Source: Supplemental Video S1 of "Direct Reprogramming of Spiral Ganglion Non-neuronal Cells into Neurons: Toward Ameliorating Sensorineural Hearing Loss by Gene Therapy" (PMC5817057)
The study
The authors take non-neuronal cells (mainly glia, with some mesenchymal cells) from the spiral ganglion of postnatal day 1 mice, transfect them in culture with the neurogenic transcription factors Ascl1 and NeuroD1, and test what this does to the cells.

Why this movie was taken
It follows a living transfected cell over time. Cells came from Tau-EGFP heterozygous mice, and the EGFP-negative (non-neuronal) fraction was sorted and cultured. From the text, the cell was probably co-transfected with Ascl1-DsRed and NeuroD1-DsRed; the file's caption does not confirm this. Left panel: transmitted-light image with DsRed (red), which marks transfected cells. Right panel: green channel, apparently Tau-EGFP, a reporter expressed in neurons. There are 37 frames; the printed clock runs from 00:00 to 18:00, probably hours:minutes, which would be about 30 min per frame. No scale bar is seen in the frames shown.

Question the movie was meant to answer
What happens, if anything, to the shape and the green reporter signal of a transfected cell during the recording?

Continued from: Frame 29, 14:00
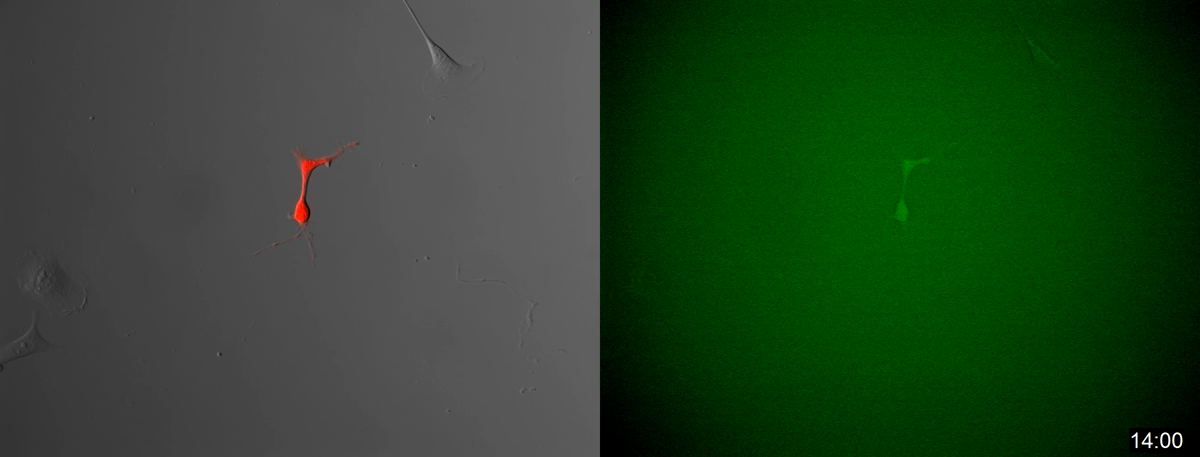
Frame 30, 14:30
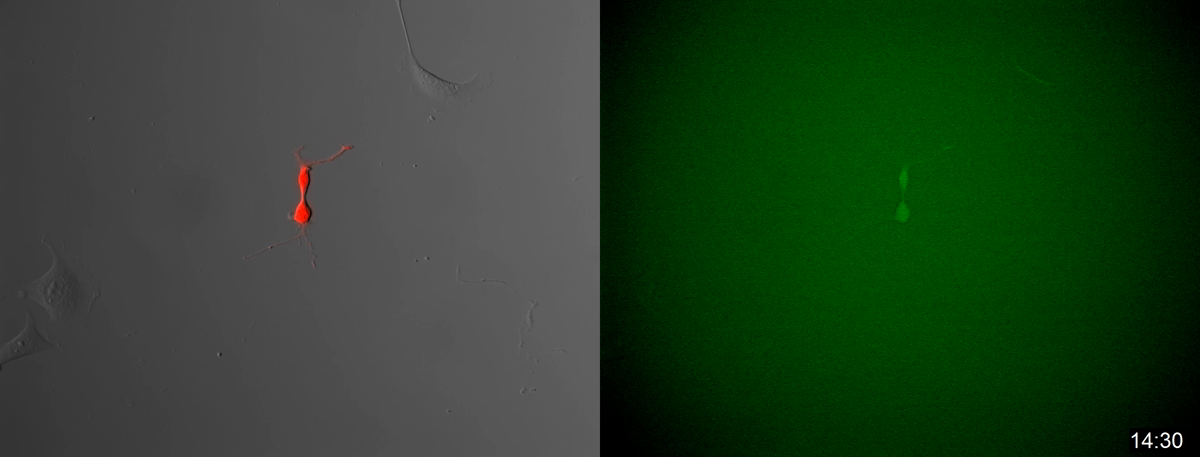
The transfected cell is pulling cytoplasm back out of its forked tip rather than committing it to the favoured arm. The DsRed-filled fork has collapsed into a spindle-shaped swelling in the outer shaft, with a narrow waist between it and the soma. Both arms are reduced to thin strands, the favoured one slightly shorter with a small knob at its tip. The knot has now moved to the fork, again fitting retrograde transport or membrane retraction. Local actomyosin contraction probably drives this.

Migrating neurons in other systems form a swelling ahead of the nucleus before the soma jumps forward, but this one seems to arise by backflow, and the soma has only become broader without advancing. The longer basal process has extended slightly, so my suggestion of steady forward traction is weakened.

Tau-EGFP marks the swelling, soma and arm knob, as thickness or bleed-through would predict, with no clear net rise. The incoming DsRed-negative cell's broad front flattens as its outline fades in that channel.

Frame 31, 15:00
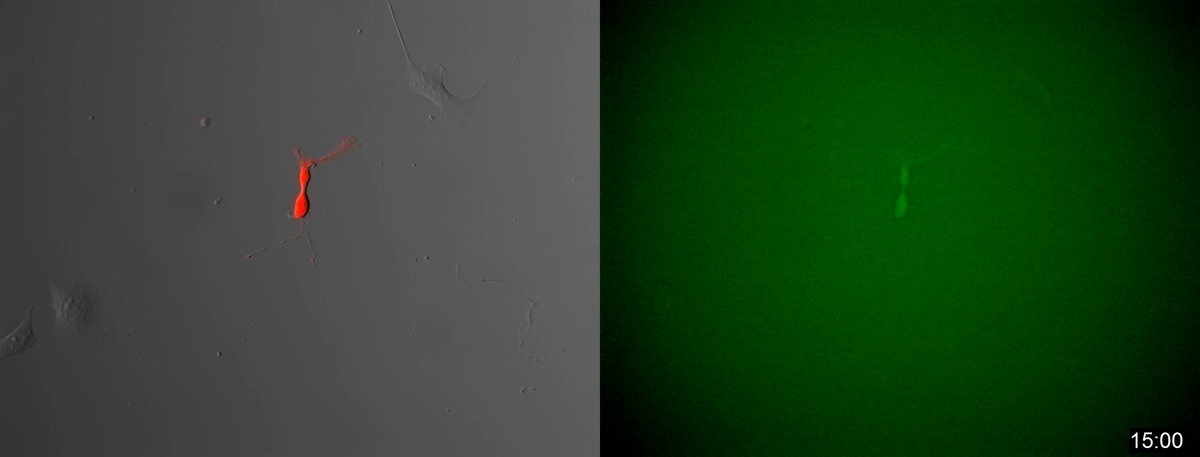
The transfected cell has moved its soma forward while its front spreads again, so the swelling in the shaft may have been preparing a step after all. The soma has elongated and advanced by roughly a quarter of its length, while the fork has barely moved. The distance between soma and swelling has shortened, and the swelling is smaller. The basal processes keep their tips nearly in place as their shared root thins to a beaded thread, consistent with rear tethers being stretched. Myosin contraction behind and microtubule pulling ahead could move the soma this way, as in migrating neurons in other systems, but the nucleus is not resolved and a bipolar glial cell could do the same.

The favoured arm has reopened from a thin strand into a feathery sheet, so the previous withdrawal was another temporary phase of its protrusion cycle.

Tau-EGFP follows the elongated soma and smaller swelling, with only a faint trace along the spread arm and no clear net rise. Movement has resumed without evidence of reporter activation.

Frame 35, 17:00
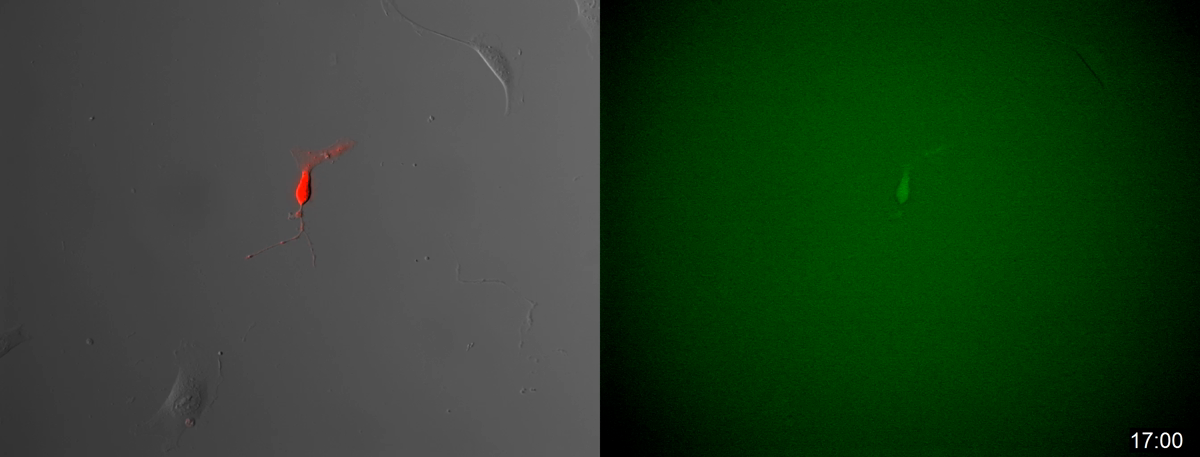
The transfected cell moves its soma in a jump, supporting the idea that the shaft swelling prepared a step. Until 16:30 the soma rear stays put while DsRed-filled cytoplasm shuttles ahead of it: a packet enters the favoured arm, the fork fills, then the swelling draws back toward the soma. Behind the soma, a thin web opens at 15:30 and closes again by 16:00, so the rear still protrudes briefly. By 17:00 the waist is gone and soma and swelling form one teardrop, its rear advanced by about half a soma length. A small side tag stays behind on the thin, beaded trailing stalk, so the soma has slid away from a held rear. Contraction behind or traction from the front could drive this. Migrating neurons also form a swelling ahead of the soma before it moves [PMC7490296], but the nucleus is unresolved here, and bipolar Schwann cells also move their somas along a leading process [PMC3522601]. The front meanwhile spreads into a thin lamella without gaining reach.

The incoming DsRed-negative cell turns aside without contact, narrowing into a spindle.

Tau-EGFP follows the merged body with no net rise, so this neuron-like movement still lacks reporter support.

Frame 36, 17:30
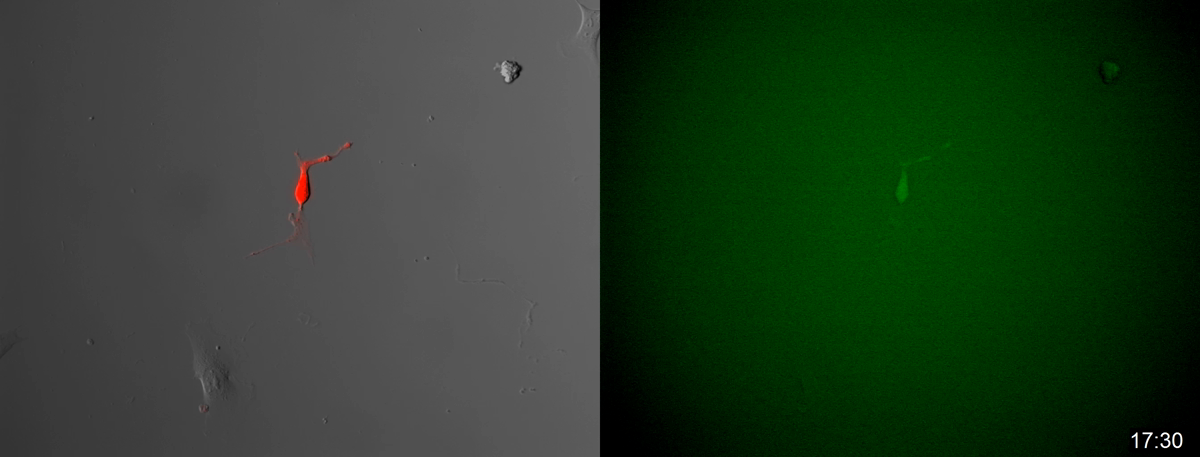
The transfected cell pauses after its soma jump and reorganizes both ends. Its soma barely moves, while the front lamella collapses into a beaded strand of almost unchanged reach, its base and swellings filled with DsRed-bearing cytoplasm. This is another explore-and-retract cycle, probably loss of the actin sheet with cytoplasm refilling the arm. Behind the soma, the beaded stalk's branch point has opened into a thin, spiky web, as it did briefly at 15:30, while the basal process tips stay nearly in place. The rear can therefore still protrude, so it is not just a passive tether.

The DsRed-negative spindle cell has rounded into a knobbly clump and lost its tail. Blebbing or early death seems likelier than mitosis, but one frame cannot decide.

Tau-EGFP over the soma is not brighter; it only looks so because the background has dimmed. The rounded DsRed-negative cell, though thick, gives no net signal in that channel, only pale patches inside a dark rim. Thickness alone therefore does not explain the transfected cell's glow, and DsRed bleed-through or weak true EGFP both remain possible.

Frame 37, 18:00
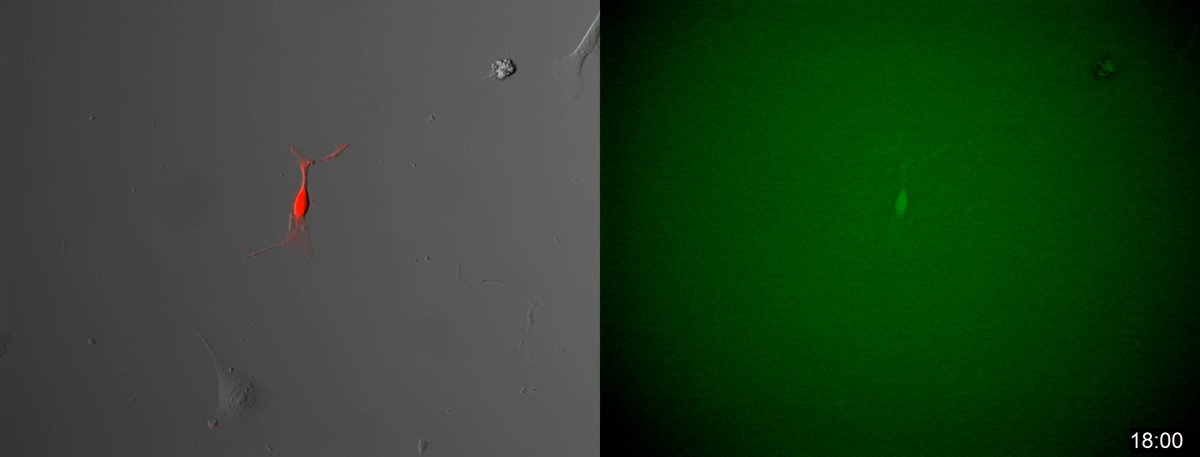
The transfected cell slides its soma back toward the rear, undoing the recent jump. The soma retreats by nearly half of its length, bringing its rear edge back to where it lay at 16:30, while the fork stays nearly in place and the shaft between them stretches into a thin strand. The rear web widens into a thin sheet that now meets the soma, so new adhesion and contractile pull there probably outcompeted the front. The favoured arm thins as the other spreads a small fan. This reversal weakens the comparison with directed two-stroke neuronal migration and suits a bipolar cell shifting between two ends. Cultured Schwann cells reverse direction through such shape changes [PMC3522601], though immature neurons may do this too.

The clumped DsRed-negative cell remains knobbly without dividing, keeping blebbing or death likelier.

Tau-EGFP fades in the thinned arm and is clearest over the soma, where its contrast is now nearly three times that at 00:00. The signal summed over the whole cell has not increased in that time, so the cell has concentrated its fluorescence rather than visibly adding to it. Over 18 hours, the flat cell became compact and process-bearing, a neuron-like but still changeable shape, without convincing reporter activation.

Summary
Ascl1 and NeuroD1 are transcription factors that can switch on neuronal genes, and Tau-EGFP should report one such switch. The movie shows the cytoskeletal and adhesive behaviour of one DsRed-expressing cell, probably carrying both factors. From 00:00 to 08:00 it stays largely spread, extending and withdrawing lamellae while a DsRed-negative neighbour goes through mitosis and others crawl up and briefly touch it. Mostly between 08:00 and 08:30 it contracts into a rounded soma with a slender shaft, a forked tip and thin basal processes, probably through lost spreading and actomyosin contraction. From 10:30 it repeatedly spreads and withdraws one arm of the fork, consistent with cycles of actin protrusion. DsRed-bearing cytoplasm moves between fork, shaft and soma, forming a swelling at 14:30. The soma advances by 15:00 and jumps by 17:00. By 18:00 its rear is back where it was before the jump, as a thin sheet spreads behind it. The compact form lasts more than nine hours, but its ends remain changeable.

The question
The movie answers partly. The shape change is clear: the flat, broad-based cell of 00:00 and 04:30 is compact, with a slender forked process, at 10:30 and remains so at 18:00. This form is neuron-like, but a bipolar glial cell could look the same. The green signal over the soma grows more intense, to about twice its starting contrast at 10:30 and nearly three times at 18:00. Summed over the whole cell, however, it does not rise; it falls by about a tenth after compaction, much like the background. The cell is therefore concentrating a signal present from the start. DsRed-negative cells give dark-rimmed outlines with almost no net signal, so the transfected cell's glow is not refraction alone. DsRed bleed-through, weak true Tau-EGFP or autofluorescence could supply it. An increase in the reporter is not established, and one cell without a transfected control cannot show that the factors caused the shape change.

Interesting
1. The cell adopts its compact form within about 30 minutes, after hours of spreading, as a neighbour that had just left meets its side process again. A contractile or adhesive switch, perhaps primed by the factors, could explain this; stress or contact could too. Cultured Schwann cells can also turn from multipolar to bipolar within half an hour without added factors [PMC3522601]. I am sure of the speed, not the cause. Image actin and adhesions in isolated cells with DsRed alone or both factors, with and without myosin inhibition.

2. The shaft swelling precedes soma advance, as in migrating neurons [PMC7490296], but the soma later reverses, as Schwann cells can [PMC3522601]. The sequence is clear; a neuronal mechanism is uncertain. Label nucleus, centrosome and microtubules, and compare with untransfected bipolar glia.

3. A DsRed-negative cell is in mitosis at the start, though only one cell can be made out after its two round bodies flatten. The transfected cell does not divide in 18 hours. It may have left the cell cycle, as neuronal differentiation requires, but one cell is very weak evidence. Compare EdU uptake or a FUCCI reporter across many transfected and control cells.

